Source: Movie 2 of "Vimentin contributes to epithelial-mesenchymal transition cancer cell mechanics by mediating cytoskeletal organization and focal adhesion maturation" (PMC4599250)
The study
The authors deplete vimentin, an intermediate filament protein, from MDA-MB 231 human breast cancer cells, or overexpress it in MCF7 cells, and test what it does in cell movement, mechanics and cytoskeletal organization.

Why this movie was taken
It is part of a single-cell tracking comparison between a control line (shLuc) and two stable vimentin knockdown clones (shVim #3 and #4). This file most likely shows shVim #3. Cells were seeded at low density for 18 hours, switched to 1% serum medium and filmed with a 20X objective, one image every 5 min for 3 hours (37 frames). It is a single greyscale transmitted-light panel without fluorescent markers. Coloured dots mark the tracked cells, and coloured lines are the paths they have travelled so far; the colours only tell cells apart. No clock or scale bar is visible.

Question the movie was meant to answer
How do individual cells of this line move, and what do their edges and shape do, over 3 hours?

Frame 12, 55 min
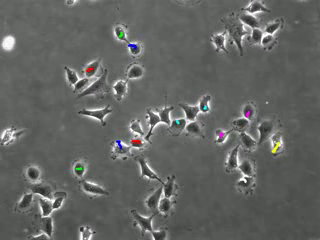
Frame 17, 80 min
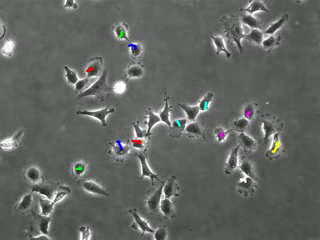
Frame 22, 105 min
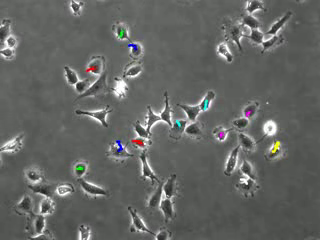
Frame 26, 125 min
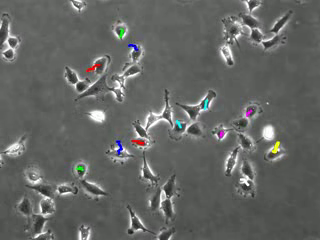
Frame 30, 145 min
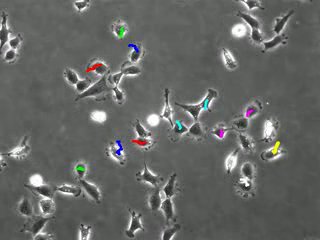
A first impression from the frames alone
A 'fried-egg' cell turns pale and gains a refractile spot for about half an hour before it rounds. Seen: the thick dark body is stable for about 80 min, gains a small bright notch at 85-95 min, then loses much of its dark contrast by 105 min. It shows a bright spot in a pale body until about 130 min, becomes a ring at 135 min and a ball by 140 min. Neighbours in the same crop keep their contrast, so defocus is an unlikely explanation. The nearby three-cornered cell goes from fully spread to nearly round within about 15 min with no such prelude. Known: mitotic entry normally thickens the body, and phase contrast follows thickness and refractive index. Inference: the cell may flatten, take up fluid, form a vacuole or blister, or reorganise its nucleus before rounding. This could be a separate route into rounding for cells that lack long arms, or an early sign of damage.

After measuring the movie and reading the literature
One cell goes pale before rounding up
One vimentin-depleted breast cancer cell lost its dark body and showed a small bright spot for about half an hour before becoming a ball, probably because it was rounding up slowly, perhaps to divide.

First, what could not be tested. There is no height, focus or DNA measurement, the movie stops before this cell divides or dies, and the control has almost no roundings. Cause, mitotic fate and any link to vimentin are therefore inferred or open.

The change itself is real, in one cell. A compact skirted cell keeps a dark body for 100 min, with a notch in its edge from about 85-95 min. Between 100 and 110 min it falls from 48 dark pixels to 3. A bright spot appears at its centre at 105 min and stays in place until 130 min, 68-106 grey levels above its surround. The cell is a ring at 135 min and a saturated ball at 140 min. Neighbours keep their darkness and global sharpness is flat, so field defocus does not explain it.

I read it as a slow start of rounding. In 8 of 8 measured roundings the dark body is gone by the ball stage, as expected when a cell grows tall in phase contrast; halo rise before mitosis and shade-off are known (PMC6414815). Here brightness and halo climb with the paling, while the open margin shrinks by only about 8-15% before collapsing at 135-140 min. Flattening should weaken the halo; it strengthens. Six of 12 aligned knockdown roundings elongate or split after 20-30 min, so mitosis is the likely context, but four, including this cell, are still undivided at the end and two are unclear.

Its timing is unusual but not unique: half the dark body is lost 35 min before the ball, against 15 min or less in 6 of 8 cells; one other fades over about 40 min. HeLa rounding takes about 14 min (PMC3763371). Neither the sudden step nor the spot is explained by thickness alone, and the spot is too small to name.

Two points went against the first reader. Three of three other clearly skirted cells keep a dark body until 15 min or less before the ball, so there is no sign of a general route for skirted cells. And a small neighbour goes pale with spots and darkens again without rounding, so the look does not predict rounding. None of seven MCF7 sequences, at 15 min sampling, shows it.

The cell's last 40 min as an undivided ball could mean damage, but 1-2 h from rounding to separation is normal elsewhere (PMC6744490). The paper does not mention the event; Fig. 1G shows only end frames. This is a confirmed single-cell observation with a probably ordinary cause.

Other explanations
1. A vacuole or bright organelle in or over the nucleus (about 20% as main cause; quite possible for the spot alone). For: the spot appears within one frame and stays within 1-2 pixels for six frames. Against: a 2-3 pixel spot does not explain loss of the whole dark body. One small neighbour (64,190) turns pale with spots at about frames 13-18 and 21-23, darkens at 25, and never rounds, so the look does not by itself predict rounding. Fluid uptake is not the usual course: BSC1 cells lose volume from prophase to metaphase (PMC2198941).
2. Early damage or death (about 10%). For: 40 min as an undivided ball, longer than the 20-30 min of the 6 that elongate. Against: smooth ball without blebbing; 3 other late balls are also undivided at the end.
3. Detachment without mitosis (about 7%). For: de-adhesion rounding looks similar (PMC10165398). Against: 6 of 12 roundings visibly elongate or split; but 6 of 12 do not show it in view.
4. Artefact: tilt, defocus of this one cell, or debris (about 3%). A faint streak crosses in frame 23, but paling starts in frame 22 and lasts; neighbours and global sharpness are steady.

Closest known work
Nearest: PMC6414815 (opened): phase-contrast halo intensity rises immediately before mitosis as cells round; shade-off makes interiors match background. Same: the optical change. Left as new: only that in one cell it lasts about 35 min with a central bright spot.
PMC3763371 (opened): HeLa rounding takes 13.6 +/- 1.8 min and begins in early prophase about 6 min before nuclear envelope breakdown. Differs: faster, measured as length retraction.
PMC2198941 (opened): BSC1 cells lose about 30% of volume from prophase to metaphase. Differs: confocal volume, other cells.
PMC6744490 (opened): vimentin joins the mitotic cortex; rounding to separation takes 1-2 h with wild-type vimentin in SW13 cells, so 40 min as a ball is not evidence of arrest.
PMC10165398 (opened): interphase rounding on detachment superficially resembles mitotic rounding.
Abstract only: PMC9106588 (focal adhesions disassemble at mitotic entry), PMC12750452 (vimentin and myosin II hold the mitotic shape).

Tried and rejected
Separate route for skirted cells: against, 3 of 3 others. Flattening: disfavoured by the growing halo. Global defocus: rejected. Debris: streak comes after onset. First footprint area was clipped by its window and hit by the streak, so it was withdrawn and replaced by the margin radius, which shows a slight shrinkage and not none. First spot detector locked onto the bright crescent; replaced by an interior peak test. Arrest: the 40 min as a ball is cut off by the end of the movie. Dark-pixel counts in clusters (main 231, main 240) include neighbours, so those leads are approximate; axis ratio for main 152 was also confounded, so its elongation is by eye. More balls in knockdown than control: not pursued, one field per line.

